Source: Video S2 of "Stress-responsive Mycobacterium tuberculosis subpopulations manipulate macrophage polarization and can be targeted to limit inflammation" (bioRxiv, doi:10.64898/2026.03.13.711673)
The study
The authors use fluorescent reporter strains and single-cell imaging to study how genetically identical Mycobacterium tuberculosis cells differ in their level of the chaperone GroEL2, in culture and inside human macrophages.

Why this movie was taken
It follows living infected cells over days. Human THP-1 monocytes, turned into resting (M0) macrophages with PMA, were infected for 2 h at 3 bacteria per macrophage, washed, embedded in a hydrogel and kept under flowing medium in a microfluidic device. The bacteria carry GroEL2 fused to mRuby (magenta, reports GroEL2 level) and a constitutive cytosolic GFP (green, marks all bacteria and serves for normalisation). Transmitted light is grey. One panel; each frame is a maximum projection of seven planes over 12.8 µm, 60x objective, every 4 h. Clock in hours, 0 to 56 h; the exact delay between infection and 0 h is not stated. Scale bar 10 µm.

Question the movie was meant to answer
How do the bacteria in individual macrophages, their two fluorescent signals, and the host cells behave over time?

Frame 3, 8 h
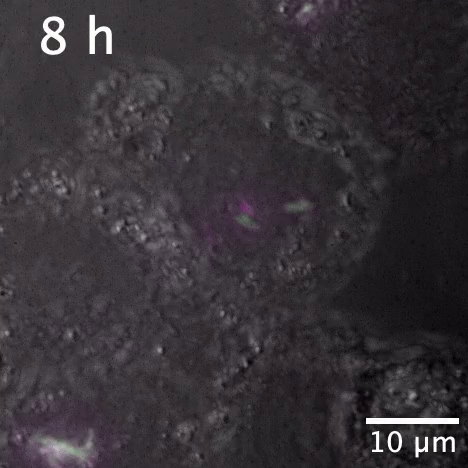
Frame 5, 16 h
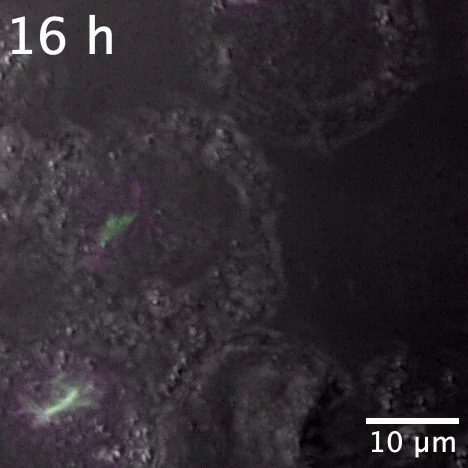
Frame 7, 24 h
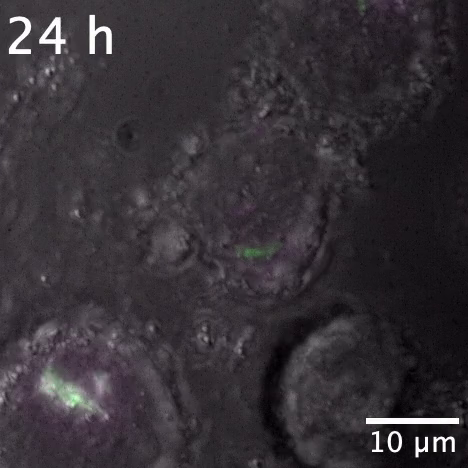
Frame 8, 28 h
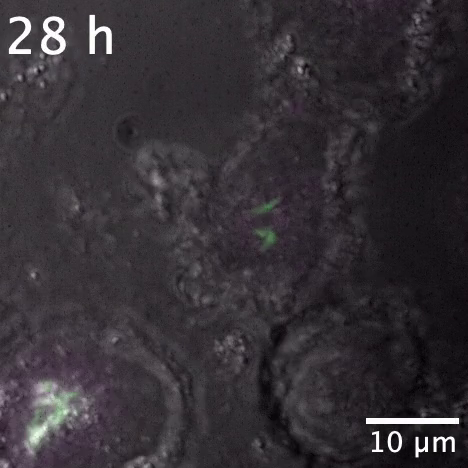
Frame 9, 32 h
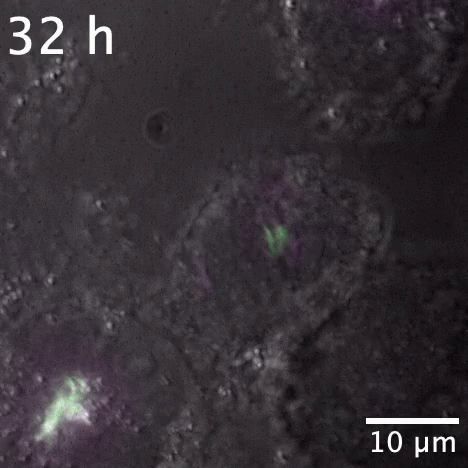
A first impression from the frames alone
The bundle's haze is GroEL2-mRuby only, with no matching GFP haze, and later follows the host body. Seen: a diffuse mRuby-channel veil surrounds the large clusters. From about 36 h it extends to the heavily infected host's margin, while bright GFP in the same bacilli gives no comparable veil. The central host shows little beyond faint early haze near its foci. Simple out-of-focus light should blur both channels. Established: mycobacterial GroEL2 has been reported outside the cytosol, at the cell surface, and reaching host mitochondria with an anti-apoptotic effect. Inference: some GroEL2-mRuby, or a cleaved mRuby fragment, may be released into the host, and the haze-filled host is the one that keeps its margin while the central host fails. Display scaling, a thicker rounded host, or red-channel autofluorescence are strong alternatives.

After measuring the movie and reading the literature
Magenta glow around bacteria is probably blurred light
A magenta glow does surround the one large bacterial clump that could be measured, but it is most likely out-of-focus light plus display settings, because a one-colour fringe also appears around bacteria with no host cell; a late widening of the glow at 52-56 h stays unexplained, so a small leak of the bacterial protein into the host is neither shown nor excluded.

The question is whether the magenta veil around a heavily infected macrophage is chaperone leaking into the host, or light. The decisive test, raw planes of both channels with an untagged-mRuby control, is not available, so the cause stays inferred.

The veil is real in the file. It surrounds the one measurable cluster in 14 of 14 frames where that cluster is in view, from 4 h. Beyond about 3 um it mostly lacks a displayed green partner. Closer in, green rises too, and at 36-44 h the red/blue and green values are both raised at 2-4 um, which a merge with transmitted light cannot resolve. The veil is not shown to follow the host: its edge lies inside the rim in 3 of 6 row profiles and is ambiguous in 3, including a 56-h step near the margin that may be a compression edge.

I tested blur by fitting one kernel on 12-32 h and predicting 36-56 h. It holds at 2.5-4 um in 6 of 6 held-out frames, but at 4-6 um in only 1 of 6, and at 56 h the observed excess is 2.6 times the prediction. Saturation of the cluster does not account for this. Growth in depth or host rounding could, but so could late leakage. The test cannot by itself tell blur from diffusion.

The better evidence is elsewhere. In Video S1 there is no host, yet 5 of 5 early frames have a magenta-dominated fringe around cells that are clearly green. The fringe evens out by 84 h; whether it turns green-weighted depends on the mask. It is narrower than the veil here, so it supports the principle and not the width. In the paper's separate-channel sections, both Bright examples (S5B, S5D) have haze in GFP and mRuby in matching places. Against this, one projected cluster in S5N looks slightly wider in mRuby than in GFP. The optics fit: 1.42 NA, seven planes over 12.8 um, maximum projection, stronger mRuby illumination. Light spreading from packed bacteria, more at longer wavelengths, is described in print.

GroEL2 release itself is known: Western blots here, and confocal staining beyond phagosomes at 48 h, with an anti-apoptotic effect, elsewhere. This movie does not add to it. The veil exists at 4-8 h, and one surviving host beside one failing host cannot show protection. I put blur plus display at about 78% and a material leaked part at about 12%; the late widening is the only piece left open.

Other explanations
1) GroEL2-mRuby or free mRuby in host cytosol, as a material part of the veil: about 12%. For: release by Western blot (Fig 3D, 6A); confocal staining beyond phagosomes at 48 h (PMC5399554); late widening not explained by fixed blur or clipping. Against: veil from 4-8 h; a similar one-colour fringe without a host; GFP haze alongside mRuby haze in 2 of 2 Bright panels. Untested by any specific control.
2) Red autofluorescence: about 5%. For: mRuby had ten times the transmission and twice the exposure. Against: the excess is centred on bacteria; the central host body shows none comparable. No uninfected or mRuby-free control.
3) Compression: shapes the blocky edge and may make the 56-h step; the veil spans many blocks, so not the sole cause (rest, about 5%, with unknowns).
4) Haze-filled host survives because of GroEL2: untestable with 1 surviving versus 1 failing host. Fig 5L shows 1 large cluster in an annexin V+ cell.

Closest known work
Nearest for the explanation: PMC11368818 (opened by passages): light spreads beyond cell boundaries into surroundings ('light bleedthrough'), grows with colony size, and longer wavelengths blur more. Same: halo around packed bacteria. Differs: colonies on pads, not macrophages.
Nearest for the reader's idea: PMC5399554 (opened by passages): GroEL2/Cpn60.2 stain limited to bacteria at 24 h, beyond them at 48 h (46.7% BCG, 41.9% Mtb), reaching mitochondria, anti-apoptotic. Differs: RAW cells, confocal antibody staining and fractions; here a live tag and a veil at 4-8 h.
PMC4022732 (opened by passages): Hip1 cuts GroEL2 at Arg12/Gly13; cleaved form in supernatant. A C-terminal tag would then stay on the released form (inference).
Left as new: nothing established; only the unexplained late widening around one cluster.

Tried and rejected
Clipped cluster core as cause of the 56-h residual: rejected, 0-1% of core pixels clipped. 'Kernel predicts the veil closely through 48 h': withdrawn; raw means hid above-background errors at 4-6 um. 'S1 fringe reverses': withdrawn as mask-dependent; the first mask used the brighter channel at each pixel and biased the fringe. 'Excess several um inside the rim at 24-28 h': narrowed to 28, 40 and 44 h. Octant halo radii of 0.5 um are caused by green-dominant edge pixels and were not used. Extracellular bacillus at 44-48 h: excess falls within about 2-3 um, but it is single and dim, no test of a thick cluster. GFP cannot be separated from transmitted light in the merge. Figure panels were compared by eye, not measured.

